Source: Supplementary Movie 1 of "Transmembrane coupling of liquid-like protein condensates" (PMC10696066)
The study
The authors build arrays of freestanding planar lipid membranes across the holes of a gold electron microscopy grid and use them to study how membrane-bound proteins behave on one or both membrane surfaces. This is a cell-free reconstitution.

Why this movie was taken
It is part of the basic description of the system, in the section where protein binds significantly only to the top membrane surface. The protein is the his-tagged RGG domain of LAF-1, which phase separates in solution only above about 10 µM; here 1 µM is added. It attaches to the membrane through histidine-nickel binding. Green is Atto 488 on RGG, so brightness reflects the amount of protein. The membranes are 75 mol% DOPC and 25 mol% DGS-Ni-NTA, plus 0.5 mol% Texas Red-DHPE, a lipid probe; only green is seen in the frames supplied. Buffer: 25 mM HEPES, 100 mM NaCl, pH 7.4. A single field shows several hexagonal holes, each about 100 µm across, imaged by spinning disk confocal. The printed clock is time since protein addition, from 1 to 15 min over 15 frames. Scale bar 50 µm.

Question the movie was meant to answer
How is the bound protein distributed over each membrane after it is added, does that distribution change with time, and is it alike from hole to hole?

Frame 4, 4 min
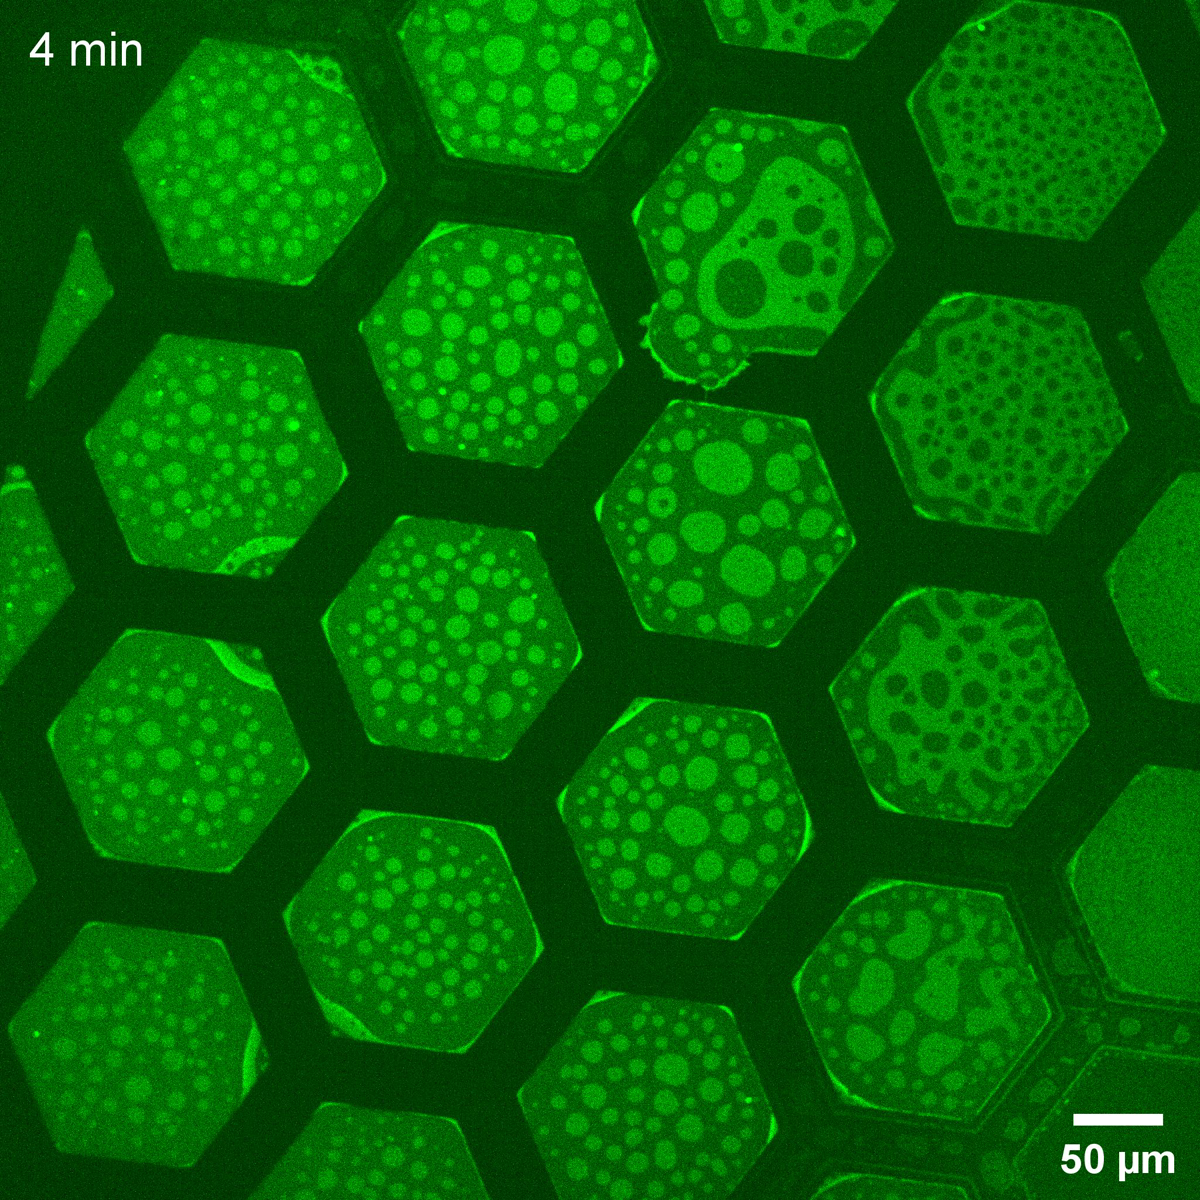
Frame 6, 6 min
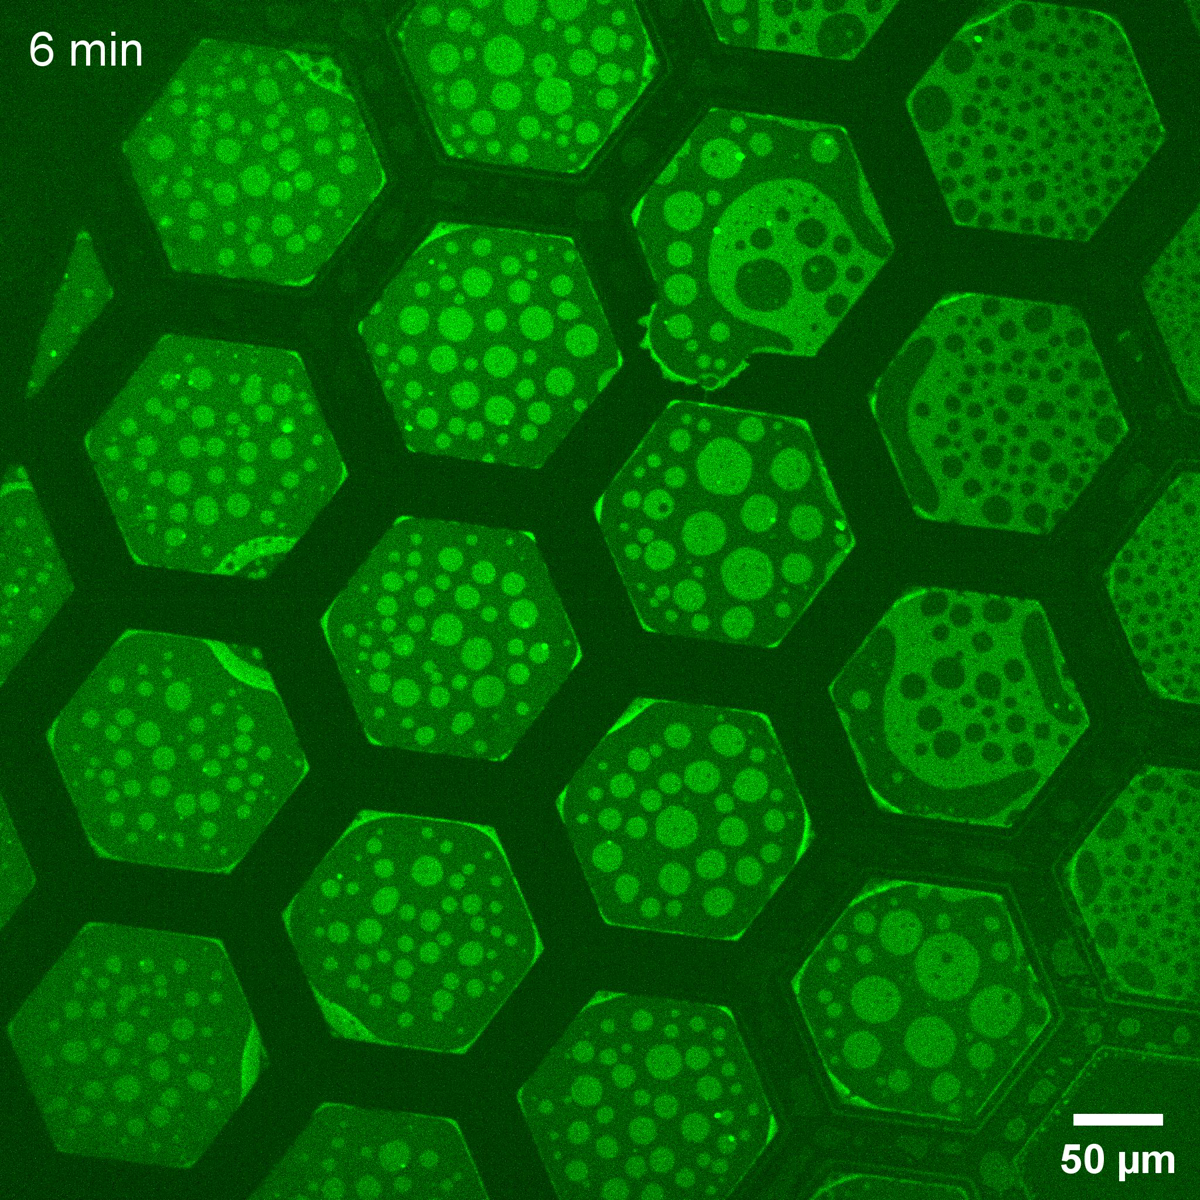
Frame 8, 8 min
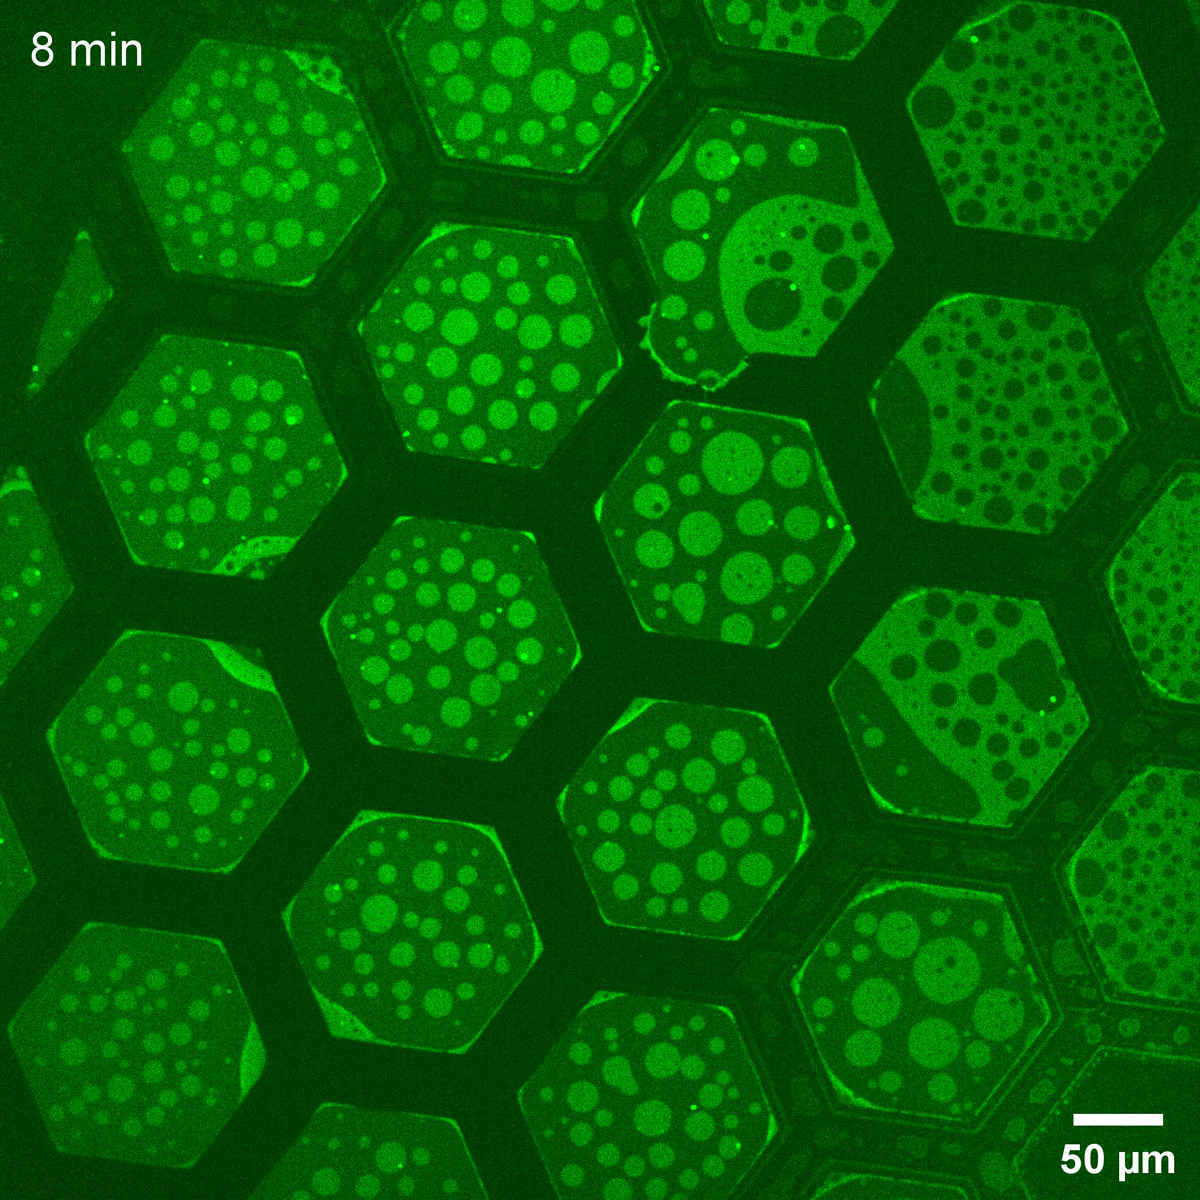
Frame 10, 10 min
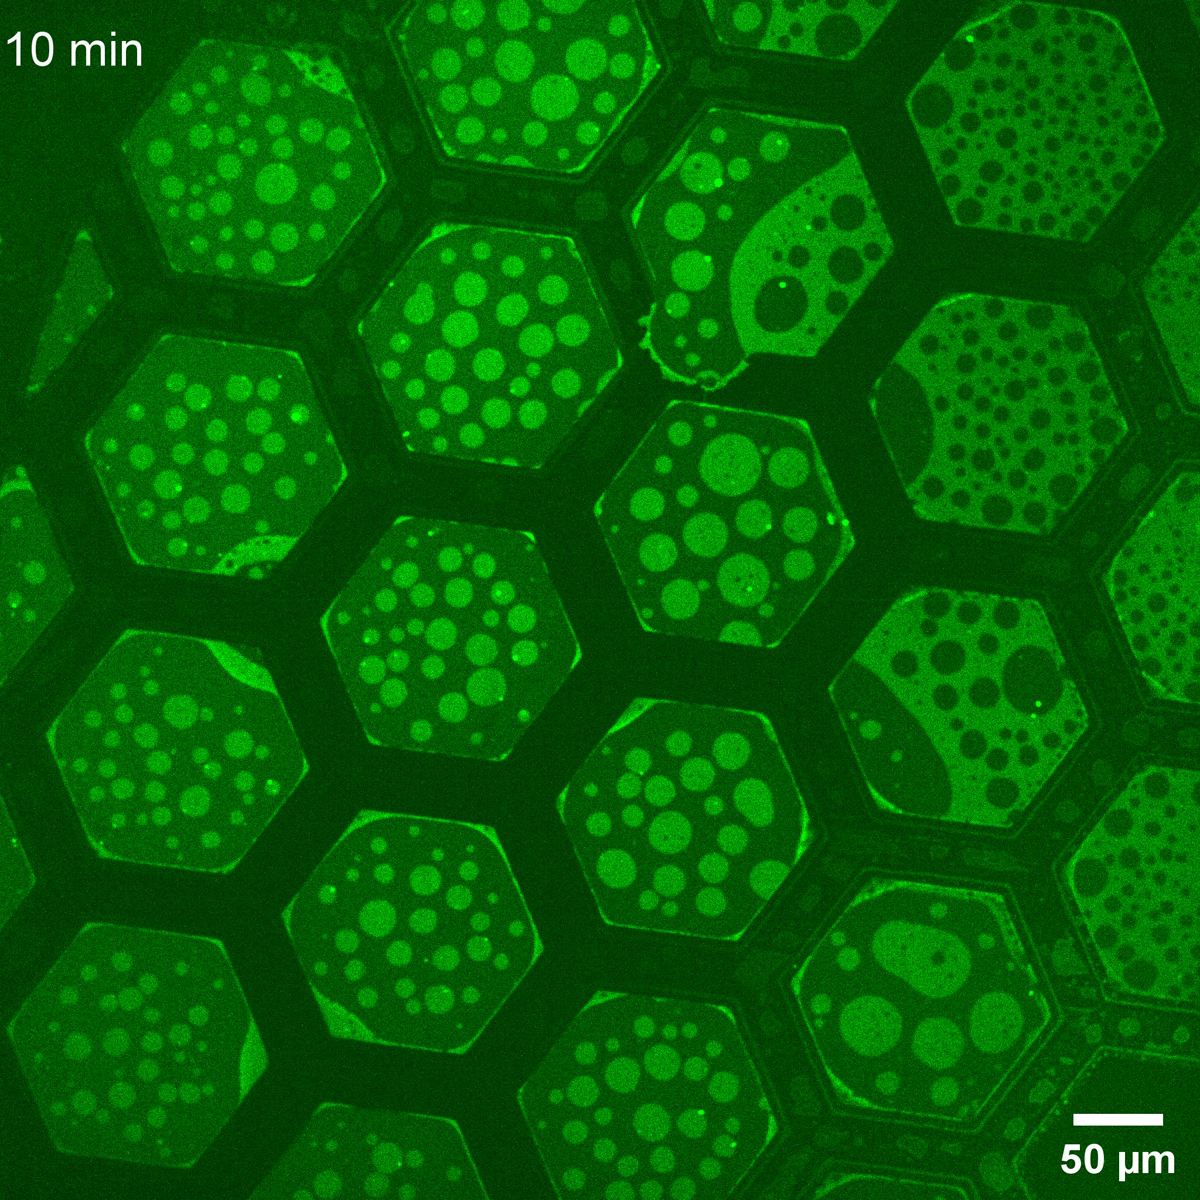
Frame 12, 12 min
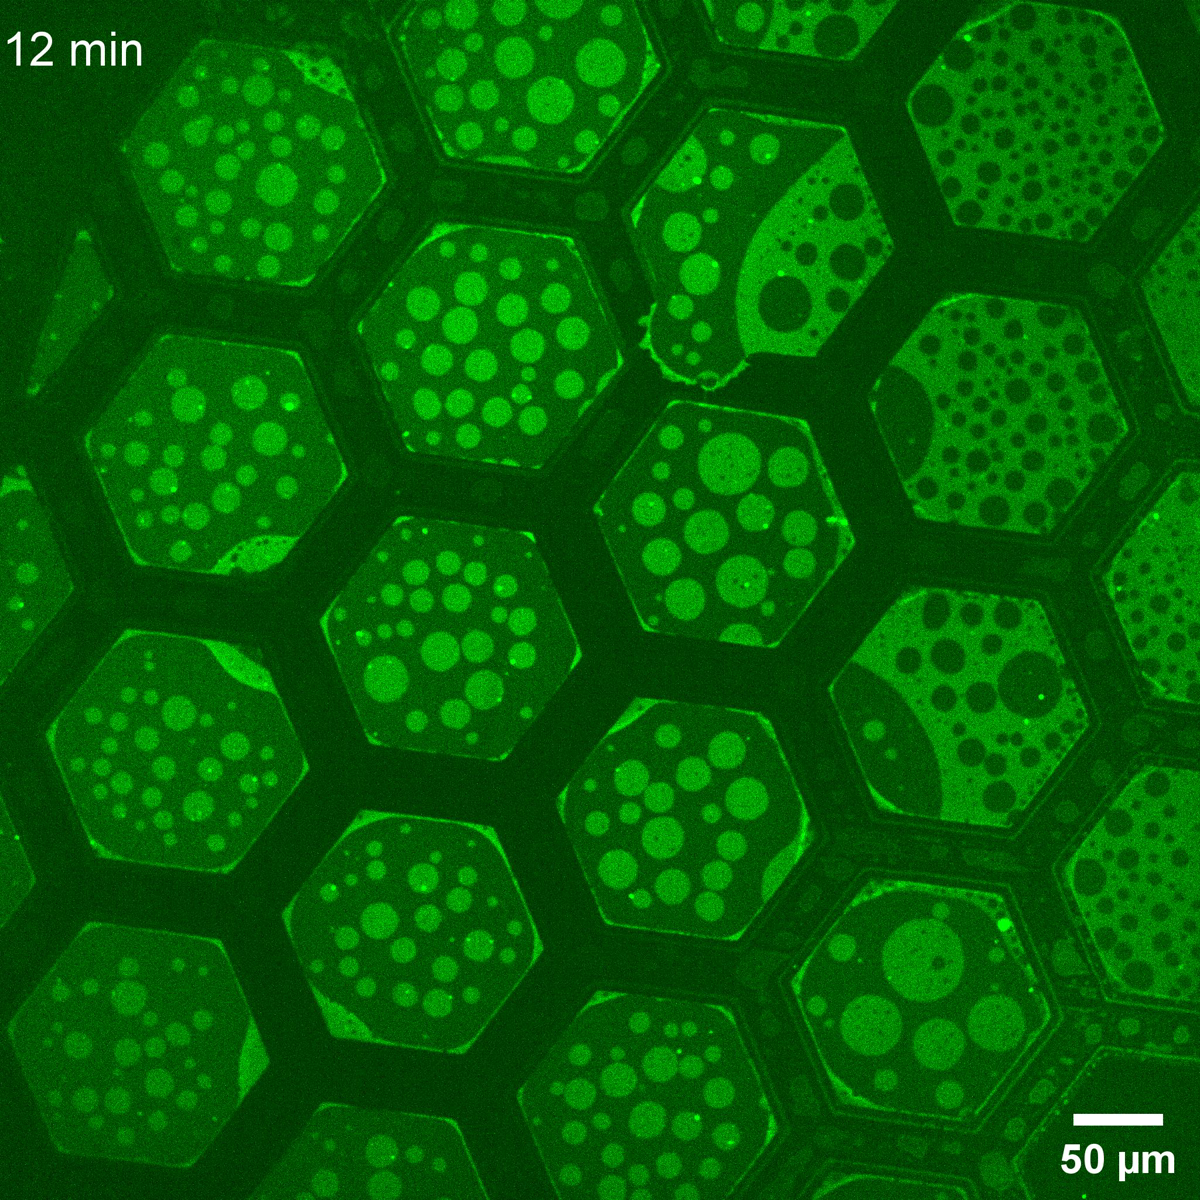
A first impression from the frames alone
Phase layout inverts in order across one grid, from protein-rich discs to protein-poor pools. Seen: at 4 and 15 min the early-demixing membranes are protein-poor with protein-rich discs, the far upper membranes are protein-rich with protein-poor pools, and one membrane between them is near half and half. The trend looks diagonal: the lowest intact hole of the far column still holds discs, while the upper holes of that column hold pools. All holes share one bath and nominally one lipid mixture, and each share stays nearly constant once demixed. Known: by the lever rule, a different area fraction means a different overall composition, if the two phases are the same everywhere. Inference: bound protein, nickel-lipid content or protein history varies along the grid, so a single grid may sample a range across the phase diagram. The later, initially dimmer membranes end with the larger rich share, which is the reverse of what simple slower delivery predicts.

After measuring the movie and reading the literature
Protein layout shifts steadily across one membrane grid
In one movie of one grid, the share of each separate membrane covered by the dense protein phase rises in order across the field, from about 0.22 to 0.70 in 14 whole membranes, so dense discs give way to a dense sheet with pale pools; the cause was not tested.

The cause cannot be tested here. That needs the lipid channel, premixed or reversed addition, a rotated grid and replicate grids. What follows is one field on one grid.

Seen: with a separate threshold in each hole, the protein-rich share falls down every column in 10 of 10 neighbour pairs and rises along every row in 8 of 8, at four time points (one setting gives 9 of 10). Among 14 whole membranes it runs from 0.22 to 0.70. The connected phase flips in 3 of 14, all in the far column, and in two edge-cut holes beyond it; the other 11 keep rich discs. Only 2 of 14 exceed one half at 15 min. The graded share is therefore stronger than the full inversion. Twelve of 14 shares change by less than 0.02 from 6 to 15 min. Domain edges are equally sharp, so focus does not make the shares.

Later demixing goes with a larger share (rho 0.92), but onset is coarse and its gradient points in another direction. 'Initially dimmer' is mostly optical: once corrected by rich-phase brightness, the relation to share is gone by 2 min. Unbound protein and left-side blur also contaminate the first frame.

The interpretation is partly supported. Different shares imply different overall composition only if the phases match, and poor/rich brightness ranges from 0.22 to 0.40. Uneven protein exposure is the best cause, about even odds, and is the authors' suggestion. Texture appears first on the left in 4 of 4 far-column, 3 of 3 second-column and 2 of 3 third-column holes, but in 0 of 4 left-column holes, which had already demixed. The sign is wrong for simple early supply, and mean signal falls from 1 to 3 min in 14 of 14 holes. A graded nickel-lipid content fits the fixed shares and weak within-hole slopes, but the his-GFP control speaks against it, at other lipid and salt values. Retained signal tracks share (rho 0.96), which weakens any claim that share is independent of bound protein.

The source paper already reports both layouts on one grid, shows them in Fig. 1b-d and 1g, counts them in Fig. 1h, plots the scatter in Supp. Fig. 2, and proposes imperfect mixing. Figs 2-4 and Supp. Figs 1, 3 and 4 add no spatial order. What is left as new is the ordering across the field and its relation to onset, in a single movie.

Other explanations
1. Graded nickel-lipid content or membrane state, with share set by conserved lipid. About 30%. For: 12 of 14 shares fixed while signal falls; at similar onset (2.5-2.6 min) far-column shares run 0.70 to 0.44; within-hole share slope at 6 min is 0.14 +/- 0.08 per 1000 px, Wilcoxon p 0.08, 11 of 15 holes positive, against 0.37 between holes, so weak and not decisive; a referee called nickel lipid the only conserved quantity. Against: his-GFP looks even, one displayed field at 15 mol% Ni and 200 mM NaCl; front-like onset inside holes.

2. Transient salt gradient from the stock (stored and labelled in 500 mM NaCl). About 10%. For: poor/rich brightness ratio is higher on the left (0.28-0.40 in columns 1-2, 0.22-0.25 in the far column; rho with share -0.69); more salt weakens separation (Fig. 2). Against: shares do not relax; that side demixes first; dilution unknown.

3. Artefact of focus, illumination or threshold, for the share: about 3%. Against: two thresholds agree and edges are equally sharp. For: hole-edge blur at 1 min follows the same axis.

4. Protein on both faces in some holes: about 3%. A brighter third level covers at most 0.5% of any of 14 holes, unlike Fig. 3b.

Other or mixed causes: the remainder.

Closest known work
Nearest opened paper: PMC10696066 (opened, source). Same movie, same variety of layouts in one condition, same imperfect-mixing explanation. What is left as new: the ordering of share across the field, and its differing direction from onset.
PMC11348069 (opened by keyword): same grid array type with lipid domains and a binding peptide; domain area studied over time and dose. No graded inversion across holes in the passages read.
PMC11648614 and PMC13256346 (abstract openings only, not opened): surface condensation of N-WASP on supported bilayers; theory of mobile tethers and wetting. Leads only.
Seven searches gave no report of the gradient; title and abstract search only.

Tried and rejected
Focus, illumination and threshold as the cause of the share. Onset alone: R2 0.72, 0.88 with y added; residual against y rho -0.72, p 0.003. Within-hole share gradient equal to the between-hole one: slopes not significant at any frame tested. A left-to-right front in every hole: dropped, since the left column is 0 of 4. 'Share does not track bound signal': dropped, since retained signal does. Two-sided binding: no third level. The a check vacant-hole value overlapped the scale bar and was replaced in a check. Edge widths failed in a check and were redone in a check, where hole 7 at frame 6 is a failed fit. Movies 2 and 3 cannot test the claim.

